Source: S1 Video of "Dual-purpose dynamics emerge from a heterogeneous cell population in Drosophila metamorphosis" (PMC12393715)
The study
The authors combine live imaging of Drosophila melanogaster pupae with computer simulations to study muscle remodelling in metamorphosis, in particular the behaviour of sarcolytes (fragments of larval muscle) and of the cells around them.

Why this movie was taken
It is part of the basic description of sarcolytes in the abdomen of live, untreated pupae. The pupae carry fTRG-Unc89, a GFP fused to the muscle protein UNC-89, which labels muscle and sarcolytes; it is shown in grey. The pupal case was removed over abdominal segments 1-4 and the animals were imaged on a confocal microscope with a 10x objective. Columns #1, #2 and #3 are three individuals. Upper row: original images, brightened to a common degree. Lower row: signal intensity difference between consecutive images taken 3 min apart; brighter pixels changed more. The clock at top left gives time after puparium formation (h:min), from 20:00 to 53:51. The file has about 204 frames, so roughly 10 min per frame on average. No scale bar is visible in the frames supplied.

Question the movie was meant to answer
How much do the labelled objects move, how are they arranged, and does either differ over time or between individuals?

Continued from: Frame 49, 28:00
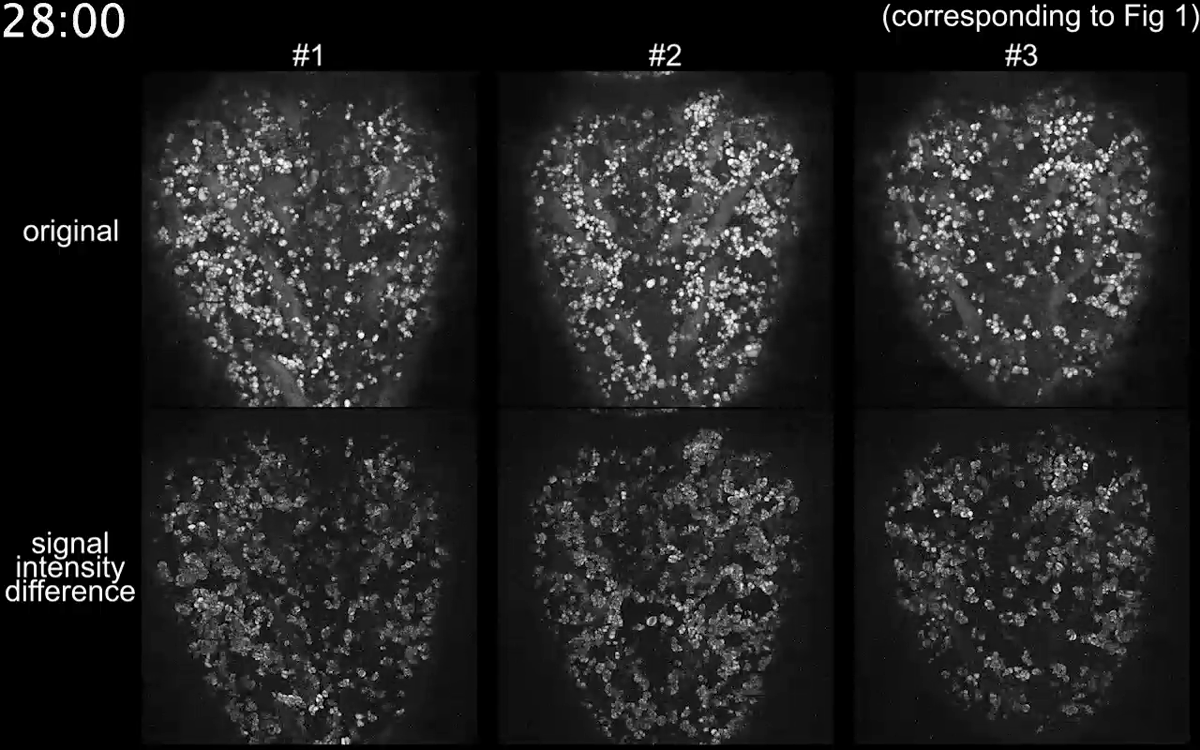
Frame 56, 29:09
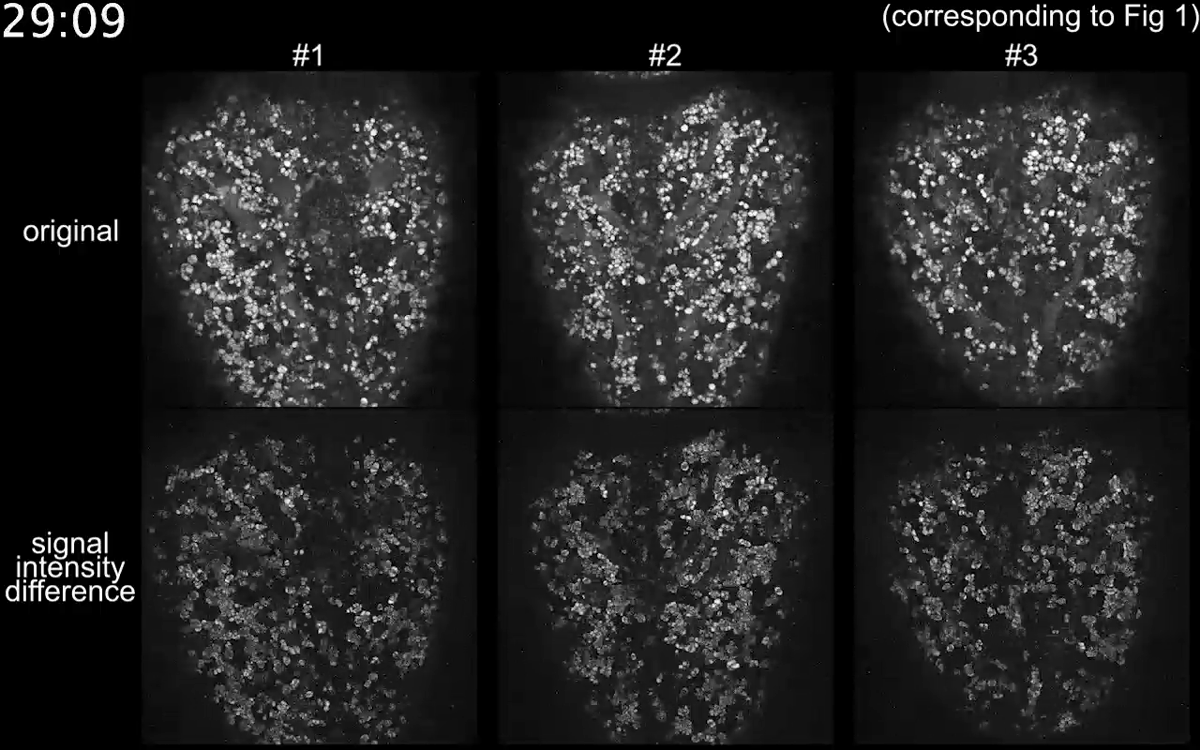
The sarcolytes in #1 and #2 are drawing apart toward the two flanks. In #2 a narrow, sparsely occupied midline lane is clear by 28:39 and remains at 29:09, extending the emptier posterior region forward; the midline now holds about a third as many pieces per area as the flanks. In #1 the anterior midline lane widens while pieces stay crowded on both sides. The dorsal vessel lies along this line, so the vessel or unlabelled fat body beside it could be excluding debris. Flow from a beating heart is less likely, because in other pupae the heart stops for most of the second day (PMC4565115).

In #3 the anterior midline stays sparse and the hind midline thins too, but scattered pieces still cross the centre, a short file of them lies between the hindmost oblique muscles by 29:09, and pieces gather over one of those muscles, obscuring an outline that was clean at 28:00. Any midline exclusion there is therefore partial.

The anterior off-midline cluster in #2 loosens by 29:09, so its pocket was only temporarily confining. Sarcolytes still dominate the 3-min differences, without clear slowing.

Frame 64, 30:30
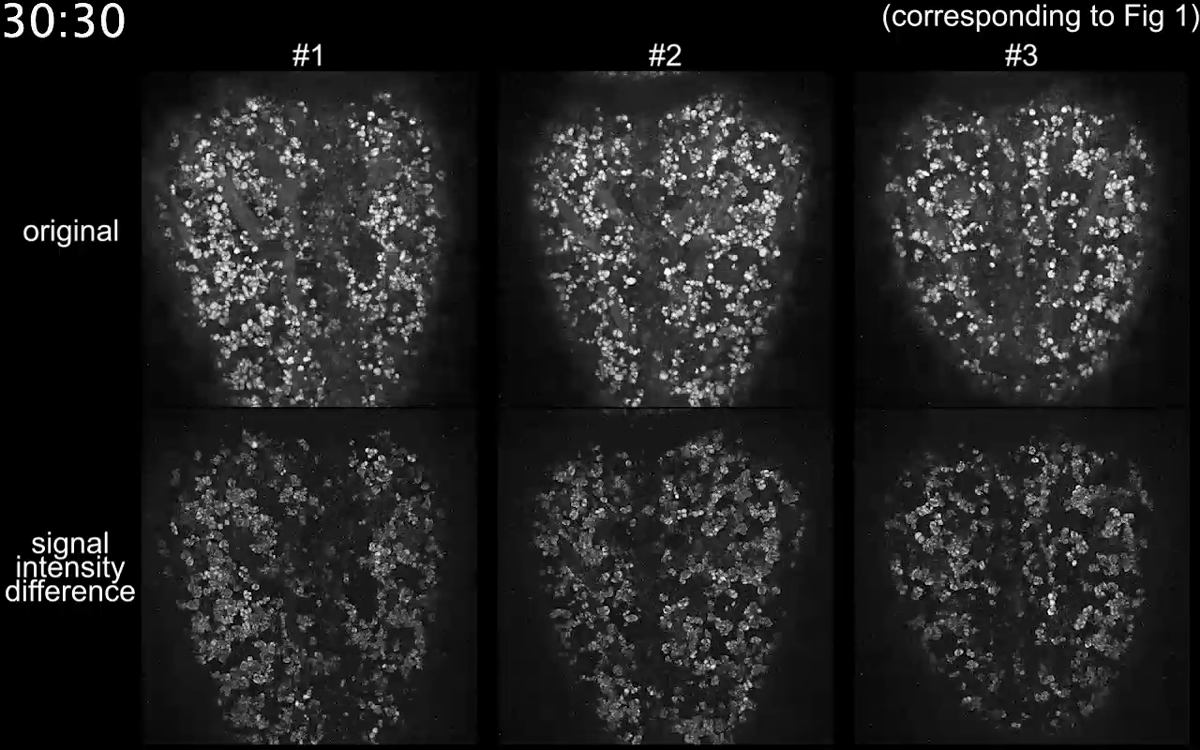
The sarcolytes increasingly sort into two flanks separated by a sparse midline. In #1 the lane now runs most of the way back between the oblique muscles, holding mostly small, faint pieces, while bright ones crowd both sides. In #2 the lane is now sparse along its whole visible length, with about a fifth of the flank density. In #3 the short file between the hindmost muscles has dispersed by 30:30, and sarcolytes instead line one side of a sparser central strip. All three thus show midline depletion, which favours a shared anatomical cause such as the dorsal vessel, though depth could contribute. Heart-driven flow is unlikely if these hearts pause on the second day as in other pupae (PMC4565115).

In #3 sarcolytes also form a sharp rim around an anterior flank gap by 29:39, bright in the 3-min differences, and it breaks up by 30:18. An unlabelled fat body cell pushing debris aside could do this.

The oblique muscles are now thin and faint and run nearly lengthwise beside the lane. One mid-segment muscle in #1 regains a clean outline as overlying debris leaves. Sarcolytes still dominate the differences, without clear slowing.

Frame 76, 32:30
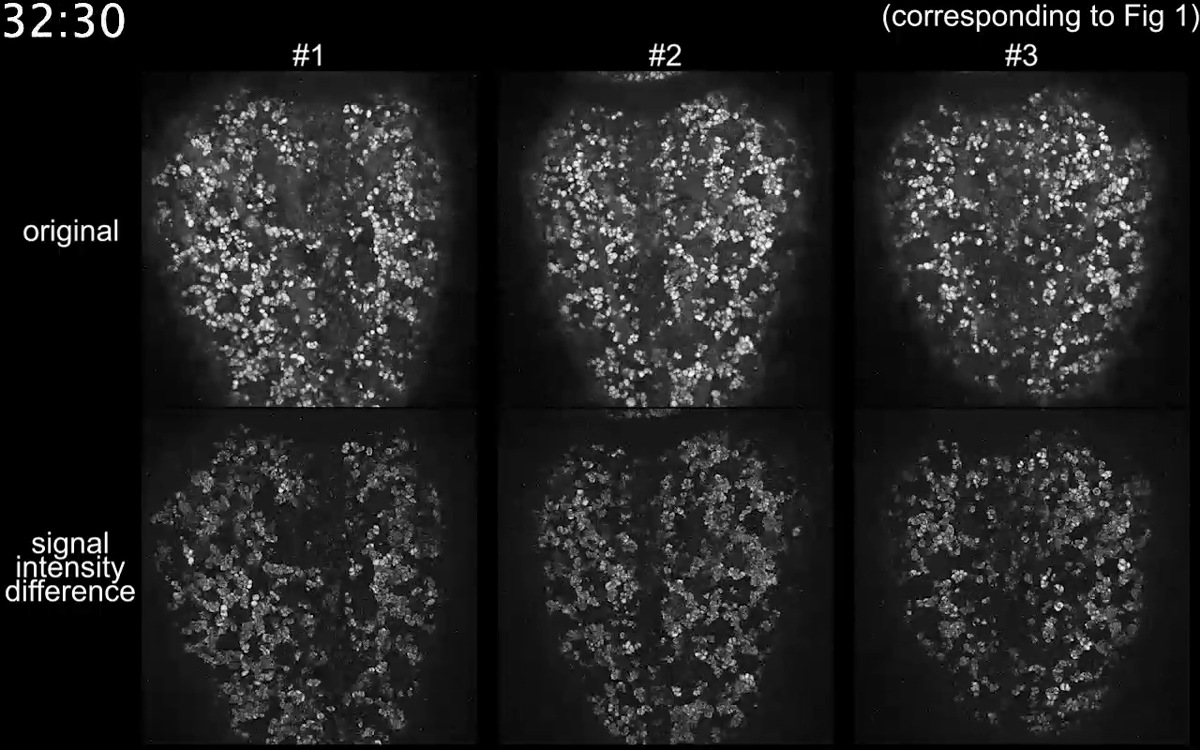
The sarcolytes keep moving within two flank populations, and the sparse midline is becoming the most lasting feature of their arrangement. In #2 the lane can still be followed past mid-abdomen, although pieces reoccupy its hindmost part by 32:30. In #1 the lane stays open with sarcolytes lining both edges, and in #3 the central strip holds mainly small, faint pieces. Its persistence for two hours, while neighbouring clumps change, supports a shared midline structure such as the dorsal vessel over chance packing.

On the flanks the debris forms short chains around unlabelled gaps. A transverse row across one flank of #2 at 30:48 is broken by 31:09, so these chains, perhaps squeezed between fat body cells, are brief.

The oblique muscles are hard to make out, yet they persist as thin, faint, nearly lengthwise bands behind the moving debris. Their UNC-89 signal is roughly a fifth of that at 20:00 while sarcolytes have dimmed little, so atrophy or sarcomere loss in early remodelling probably explains more of the fading than cover does. Sarcolytes still dominate the 3-min differences, without convincing slowing.

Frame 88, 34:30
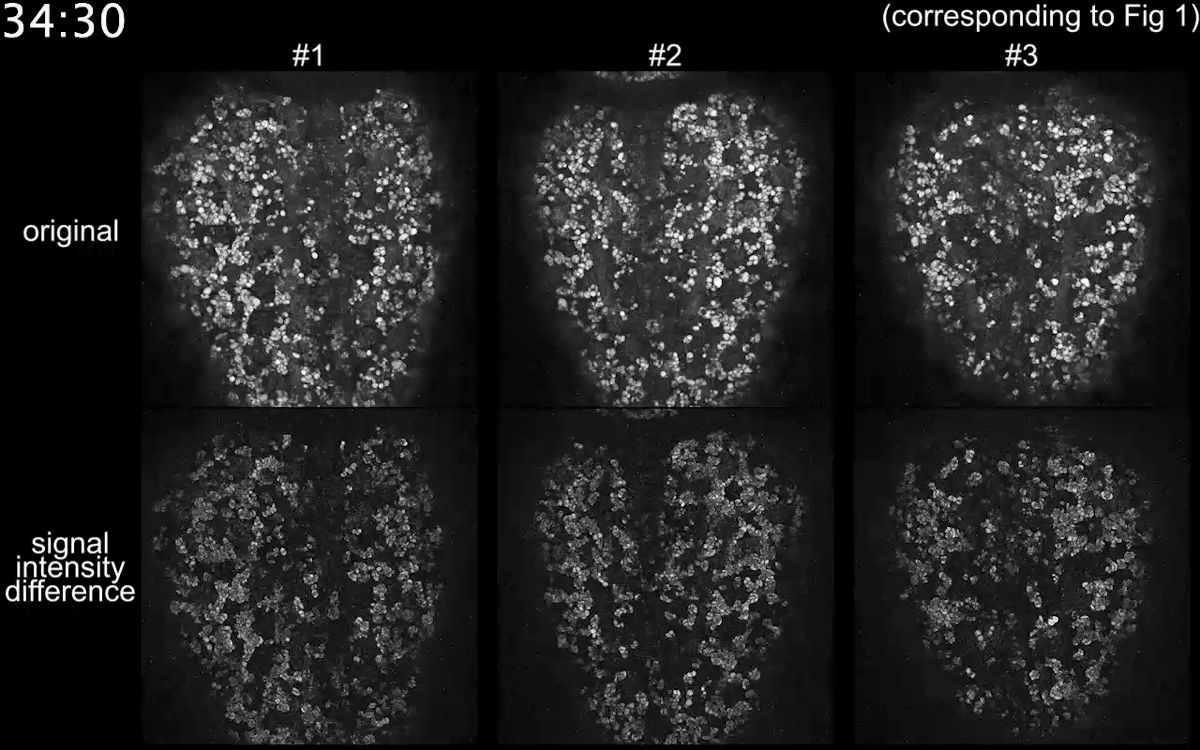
The sarcolytes keep the two-flank arrangement while neighbours within each flank continue to change, so the midline depletion now outlasts every local group I have followed. In #2 the anterior lane is broader at 34:30, and sarcolytes line its sides in loose lengthwise files. In #1 the dense file along one edge breaks up and its pieces spread out; the lane stays sparse anteriorly but is crossed by pieces farther back. In #3 the depletion is lopsided, with the central area emptier on one side of the midline. A shared midline structure such as the dorsal vessel remains a good guess, with its effective width varying as debris and unlabelled tissue shift.

On the flanks, sarcolytes curve around rounded gaps in #1 and #2 at 33:30, and these outlines are redrawn by about 34:09, again compatible with mobile fat body cells.

The oblique muscles are barely traceable in single images, but thin lengthwise bands remain where they lay, so the fibres have become thin and faint rather than broken up. Sarcolytes still dominate the 3-min differences; #1 looks slightly dimmer at 34:30, too little to call slowing.

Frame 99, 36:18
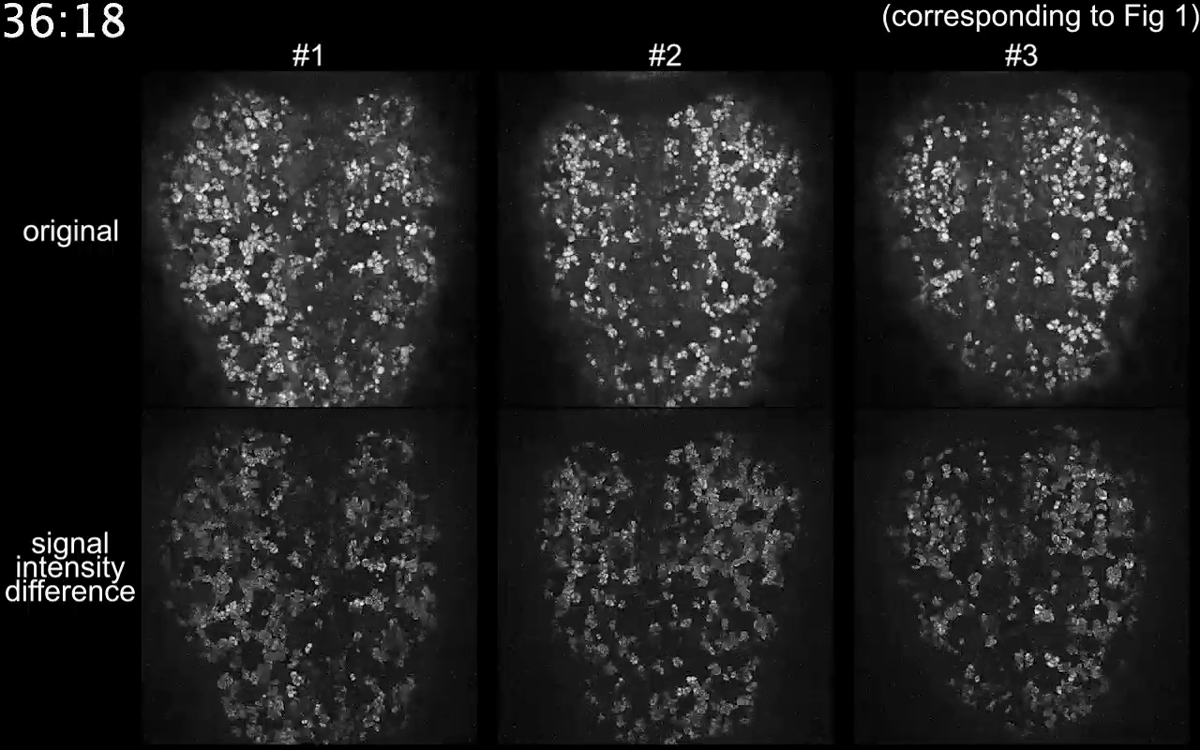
The sarcolytes begin to slow in all three animals. The 3-min differences fall by up to a tenth after 35 h while the sarcolytes keep their brightness, so dimming does not explain it, and slightly more pieces than before are found in the same place in the next image. Neighbouring sarcolytes still change places within 20 min, so this is only a partial loss of mobility. Crowding, adhesion or less pushing by unlabelled cells could each cause it.

A front-to-back bias also adds to the two-flank arrangement in #2 and, more weakly, in #3. In #2 one anterior flank becomes a continuous mesh around rounded gaps from about 35:18, while the region behind it loses about a fifth of its visible pieces and keeps only short clusters and single ones. In #3 the posterior part of one flank is also sparse by 36:18. Shifting fat body cells could carry debris forward, but sinking out of focus or digestion by hemocytes could also deplete the rear. #1 shows no such thinning.

In #1 the midline stays sparse, most of all anteriorly. In #3 small, faint sarcolytes occupy the anterior midline between two open strips, so the midline excludes debris only partly.

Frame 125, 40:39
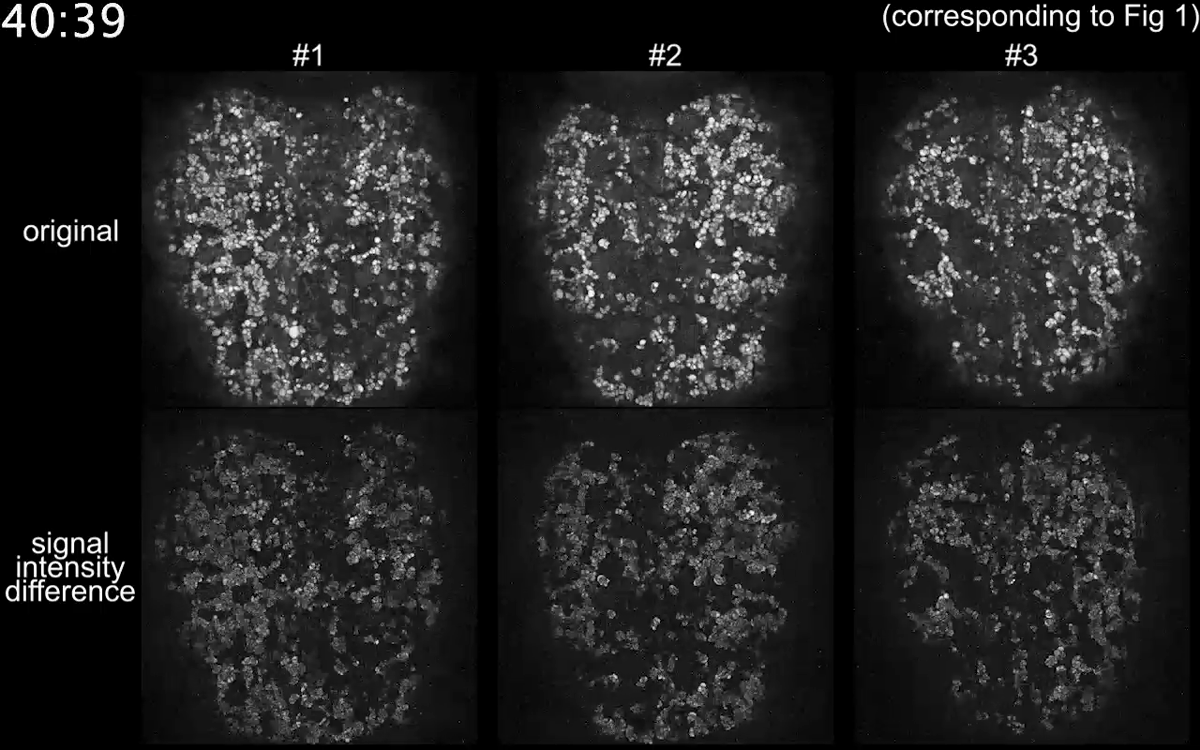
The sarcolytes are still circulating, but more slowly. The 3-min differences are more muted in all three animals without matching dimming of the original signal, and nearly three-fifths of pieces now have a match within half a sarcolyte's width in the next image, against little over two-fifths at 30:30. This strengthens the case for slower movement, perhaps through crowding or adhesion, although smaller pieces could contribute. Groupings still change over 40 min, so the sarcolytes have not become fixed.

In #1 small pieces fill much of the posterior region and cross the midline by 40:39, leaving only the anterior lane sparse. In #2 debris gathers into a curved group at the rear, separated from the anterior mass by a sparse transverse band clear by about 38:30, and its front-to-back bias remains. #1 and #3 have a similar sparse level, and the abdomen's outline is notched there, so a fold between segments may explain the band better than mobile fat body cells.

In #3 sarcolytes form a short lengthwise file along the posterior midline, while thin chains edge large gaps on the opposite flank. Midline exclusion is therefore weaker toward the rear than I proposed.

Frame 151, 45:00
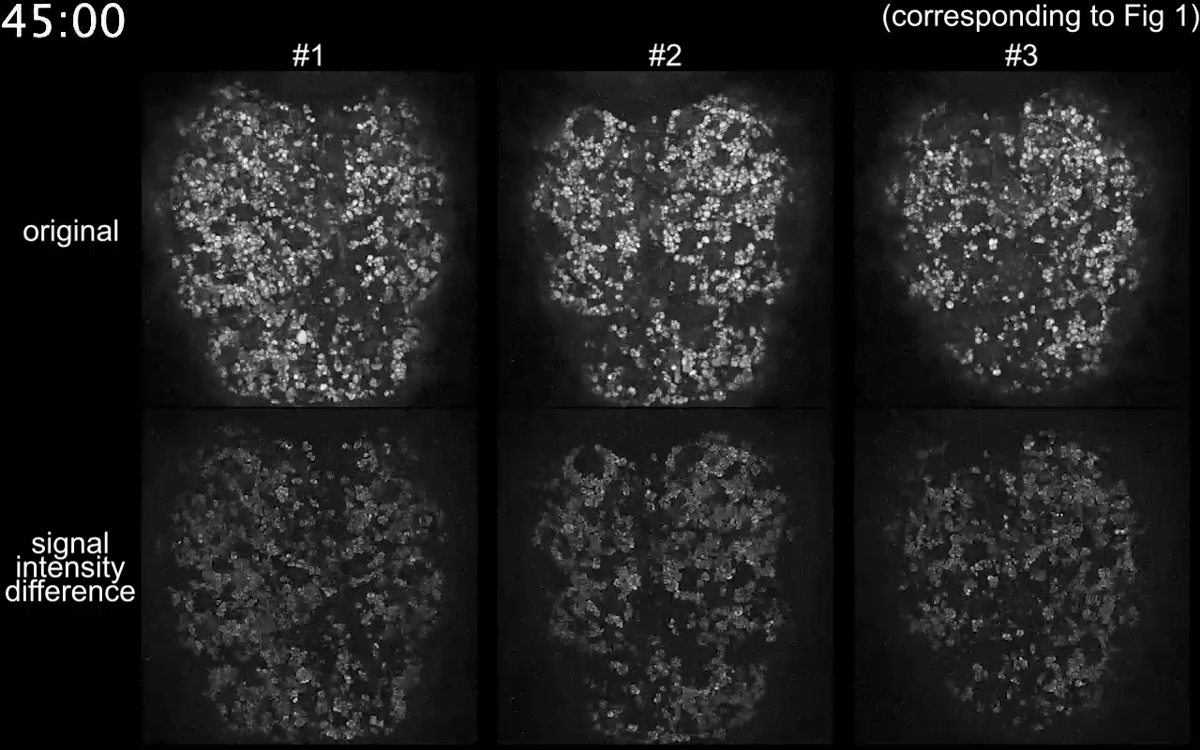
The sarcolytes are spreading into a finer mesh with many small gaps, while the sparse midline survives in part. Visible pieces become more numerous in all three animals, by about a tenth in #1 and #3 and less in #2, and the rear fills in each, so the earlier front-to-back bias weakens. Pieces probably rose into view or came apart from clumps. In #2 the sparse central area between flanks is still broad at 43:30, but by 45:00 sarcolytes have moved in from both sides, leaving a narrow lane and remnants of the transverse band. In #3 pieces enter the large flank gap by about 42:48, and the posterior midline file disperses. Such filling fits smaller or displaced fat body cells, though these remain unlabelled.

Sarcolytes can still form new arrangements: a sharp ring surrounds a rounded anterior flank gap in #2 at 45:00. In #1 a large bright piece is seen repeatedly near the posterior midline over these hours, perhaps a single slow sarcolyte.

The 3-min differences weaken again in all three animals, although sarcolytes remain abundant and bright, so gradual slowing is now more convincing. Their abundance also argues against extensive digestion so far; engulfment could precede loss of the UNC-89 signal. In other pupae, fluorescent proteins in sarcolytes last 3 to 4 days after head eversion (PMC4855724).

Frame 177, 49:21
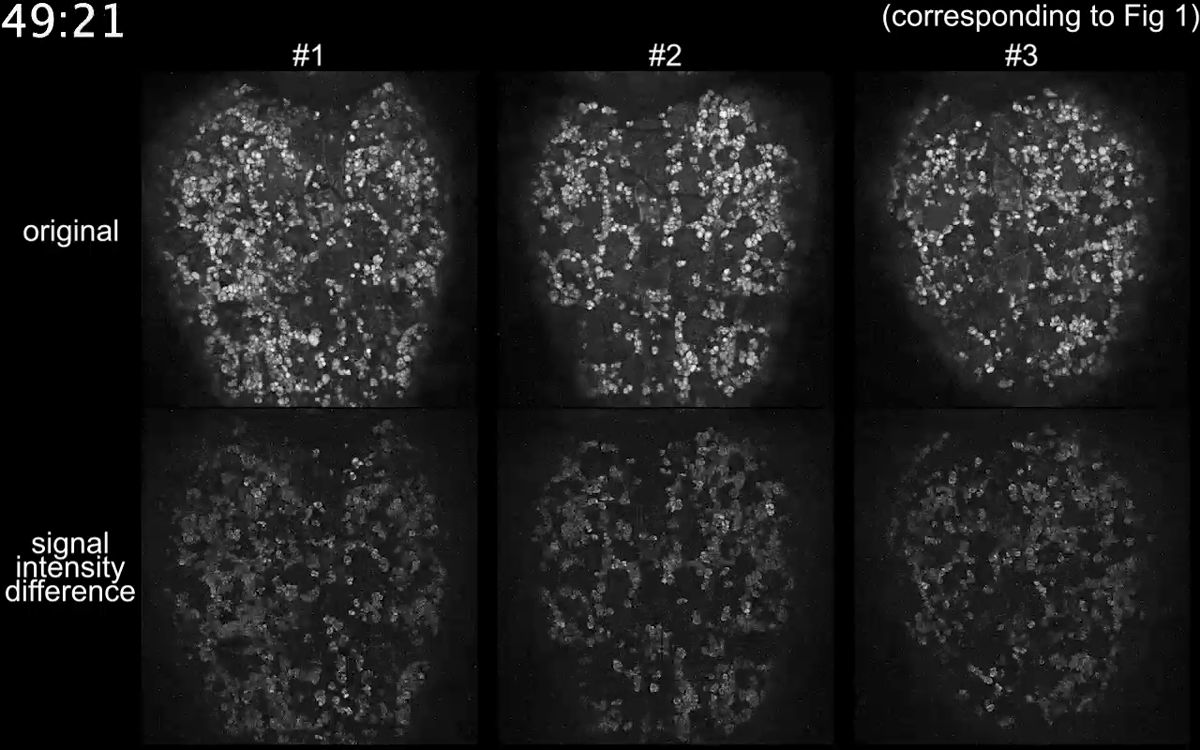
The sarcolytes are being confined to narrow seams between larger unlabelled spaces, so the fine mesh of 45:00 coarsens into chains, most clearly in #2. There the anterior flank ring breaks up by about 47:09, and by 49:21 single-file rows edge broad gaps and run lengthwise beside the midline. In #3 pieces border a large flank gap that keeps its place from about 47 h. Fat body cells pressing toward the body wall could squeeze debris into such seams. About a tenth fewer sarcolytes are visible than at 45:00 in every animal, so clearance or sinking may also have begun.

Faint lengthwise structures now show along the sparse midline in all three animals, and fine parallel lines appear at the rear midline of #2, also in its difference image. They could be the heart tube, whose striated muscle may carry UNC-89, or developing adult muscle.

The 3-min differences are dimmer still in all three animals, consistent with continued slowing. Individual chains are redrawn and a few pieces still flash strongly, so the sarcolytes remain mobile, but the overall layout of filled and empty areas now changes far less in an hour than it did before 34 h.

